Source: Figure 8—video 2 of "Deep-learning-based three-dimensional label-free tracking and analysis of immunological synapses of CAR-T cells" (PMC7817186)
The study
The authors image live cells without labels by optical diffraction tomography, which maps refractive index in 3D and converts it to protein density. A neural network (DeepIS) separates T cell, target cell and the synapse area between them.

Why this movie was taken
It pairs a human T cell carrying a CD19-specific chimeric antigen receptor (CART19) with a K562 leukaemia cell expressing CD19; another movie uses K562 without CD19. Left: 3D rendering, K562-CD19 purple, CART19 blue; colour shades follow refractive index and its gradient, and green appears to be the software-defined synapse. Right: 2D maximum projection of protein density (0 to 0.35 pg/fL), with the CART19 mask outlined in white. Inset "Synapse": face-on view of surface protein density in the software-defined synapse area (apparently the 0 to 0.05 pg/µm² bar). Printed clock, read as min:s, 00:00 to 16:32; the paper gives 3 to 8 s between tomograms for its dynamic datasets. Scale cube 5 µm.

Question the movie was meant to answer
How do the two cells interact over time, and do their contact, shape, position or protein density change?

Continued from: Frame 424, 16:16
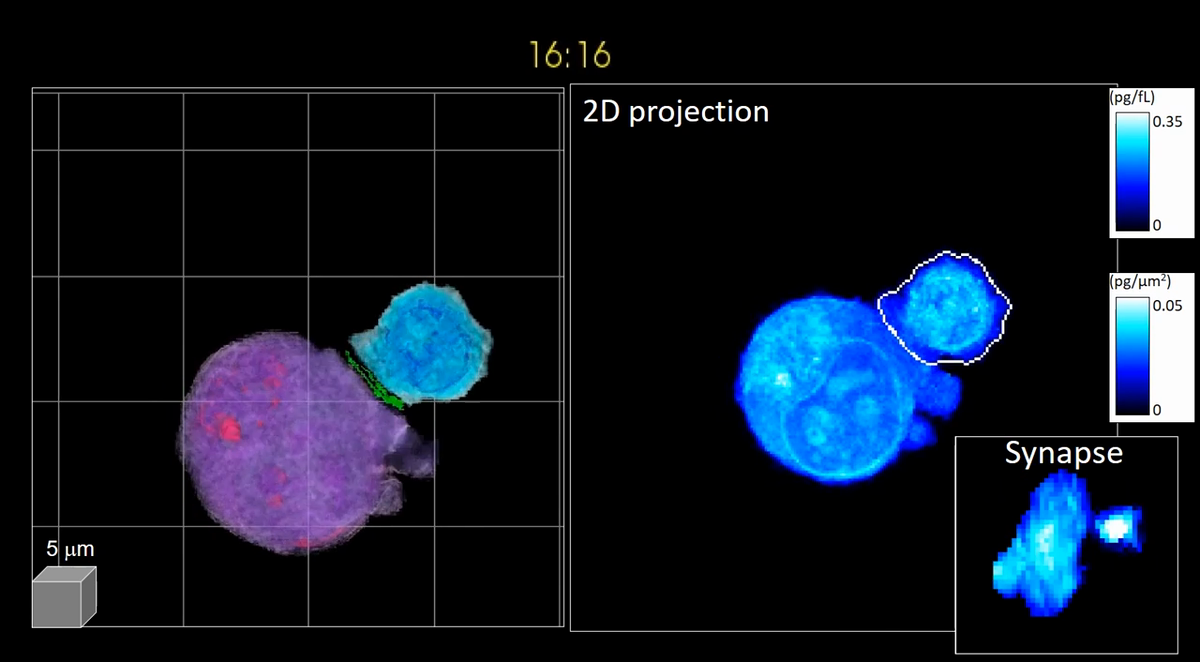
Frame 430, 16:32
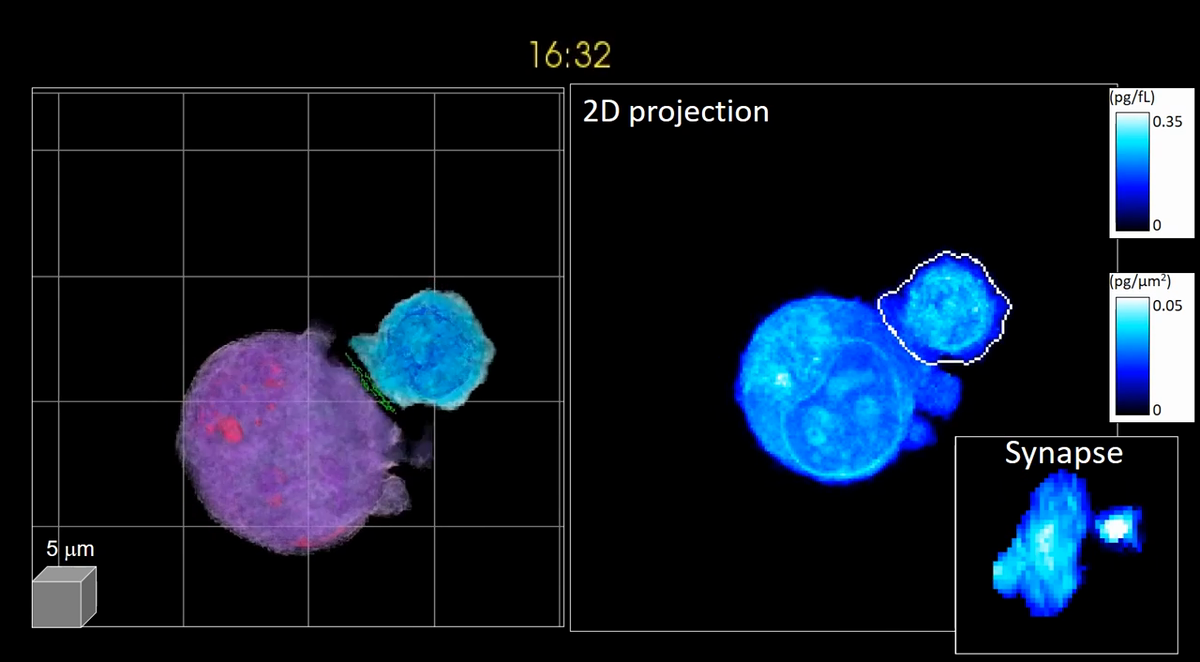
The injured K562-CD19 cell may be starting a third bleb, this time beside the opposite edge of the synapse. In the 3D rendering a small bump appears there at the very end and is clear by 16:32. The protein projection reached its last image earlier, because it runs about two tomograms or slightly more ahead of the rendering, and that image shows only a low, very dilute fringe at this edge. A small new protrusion is therefore plausible but weakly supported. Blebs on both flanks would suggest that cortical weakening is spreading around the contact, as perforin damage might cause, although relabelled T cell edge is also possible.

The first bleb looks fainter and less connected in the rendering, yet it is still broad and joined to the body in the projection. Its low density dropping below the rendering threshold is the likelier reason, so shedding is not supported. The second bleb persists. With no new projection images, these last seconds cannot show further density loss, but the target had already stopped becoming more dilute.

The CART19 cell stays rounded beside its target. Its rendered synapse thins, and the body shifts only slightly, which could mean the contact is loosening but not that it has detached. The movie ends with a damaged target whose main body is still intact, so its death remains unproven.

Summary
A CAR-T cell uses its migration machinery to find a target, then turns its front into a probable killing contact. CART19 began compact and unattached, sent out protrusions by 02:00 and polarised by 04:08. Of two later protrusions, the one facing the K562-CD19 cell touched it by about 05:20. The foot spread into a lamella, and by 07:44 the T cell had drawn its body forward. It absorbed its uropod-like rear by 09:28, spread until about 10:00, then gradually gave up synapse area, most clearly between 12:16 and 13:44. From about 13:52 the target's interior became more dilute, and by 14:24 it blebbed beside the synapse. Dilution levelled off near 10% by about 14:45 while blebbing continued. CART19 rounded up with a thinning contact; detachment and target death were not shown. CAR-CD19 binding probably stabilises the contact, actin spreads it and myosin contracts it. Perforin and granzymes would be the expected weapons, but none of these molecules was imaged.

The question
The movie clearly answers that contact, shape and position change. CART19 is separate at 00:00, elongated and touching at 05:36, broadly spread at 07:44, rounded with a smaller contact at 14:00 and loosely apposed at 16:32. The K562-CD19 cell drifts only a few micrometres and stays nearly round until it blebs. Protein density also changes: mean synaptic density rises by about 40% from 05:36 to 07:44, then declines and becomes patchy; the target loses about 10%, while the T cell's density holds. The synapse map depends on segmentation, and its late split is uncertain. The projection runs roughly 16–30 s ahead of the rendering and clock, so event times carry that uncertainty. In the companion movie, a CART19 cell formed no stable synapse with a K562 cell lacking CD19, which fits CD19 dependence, but one pair each cannot establish it.

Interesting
1. CART19 makes two opposing protrusions and keeps the one that touches. Contact may select the front, although guidance before contact is possible. Confidence is moderate for the sequence, low for the cause. Imaging actin and calcium in many pairs, with CD19-negative targets and signalling-dead CARs, would test it.

2. The target dilutes throughout within about a minute, starting before any bleb is seen, then stops. Swelling would need only about 3% more diameter, so water entry and protein leakage both remain possible; the plateau might reflect membrane repair or osmotic balance. The K562 cell without CD19 also grew small surface bumps with no stable contact, so blebs alone do not prove attack. Confidence is high for dilution and its order, low for the cause. Integrated dry mass and volume, with propidium iodide and a cytosolic fluorescent protein, would separate them.

3. Injury begins as synapse contraction ends, without visible wholesale granule convergence. Contraction might aid perforin, since mechanical force promotes its pore formation at synapses (PMC10869718), or a few unresolved granules might suffice. Confidence is low, as this is one cell pair. Labelling granules, centrosome and degranulation (LAMP1), with myosin inhibition after spreading and perforin-deficient CAR-T cells, would test it.

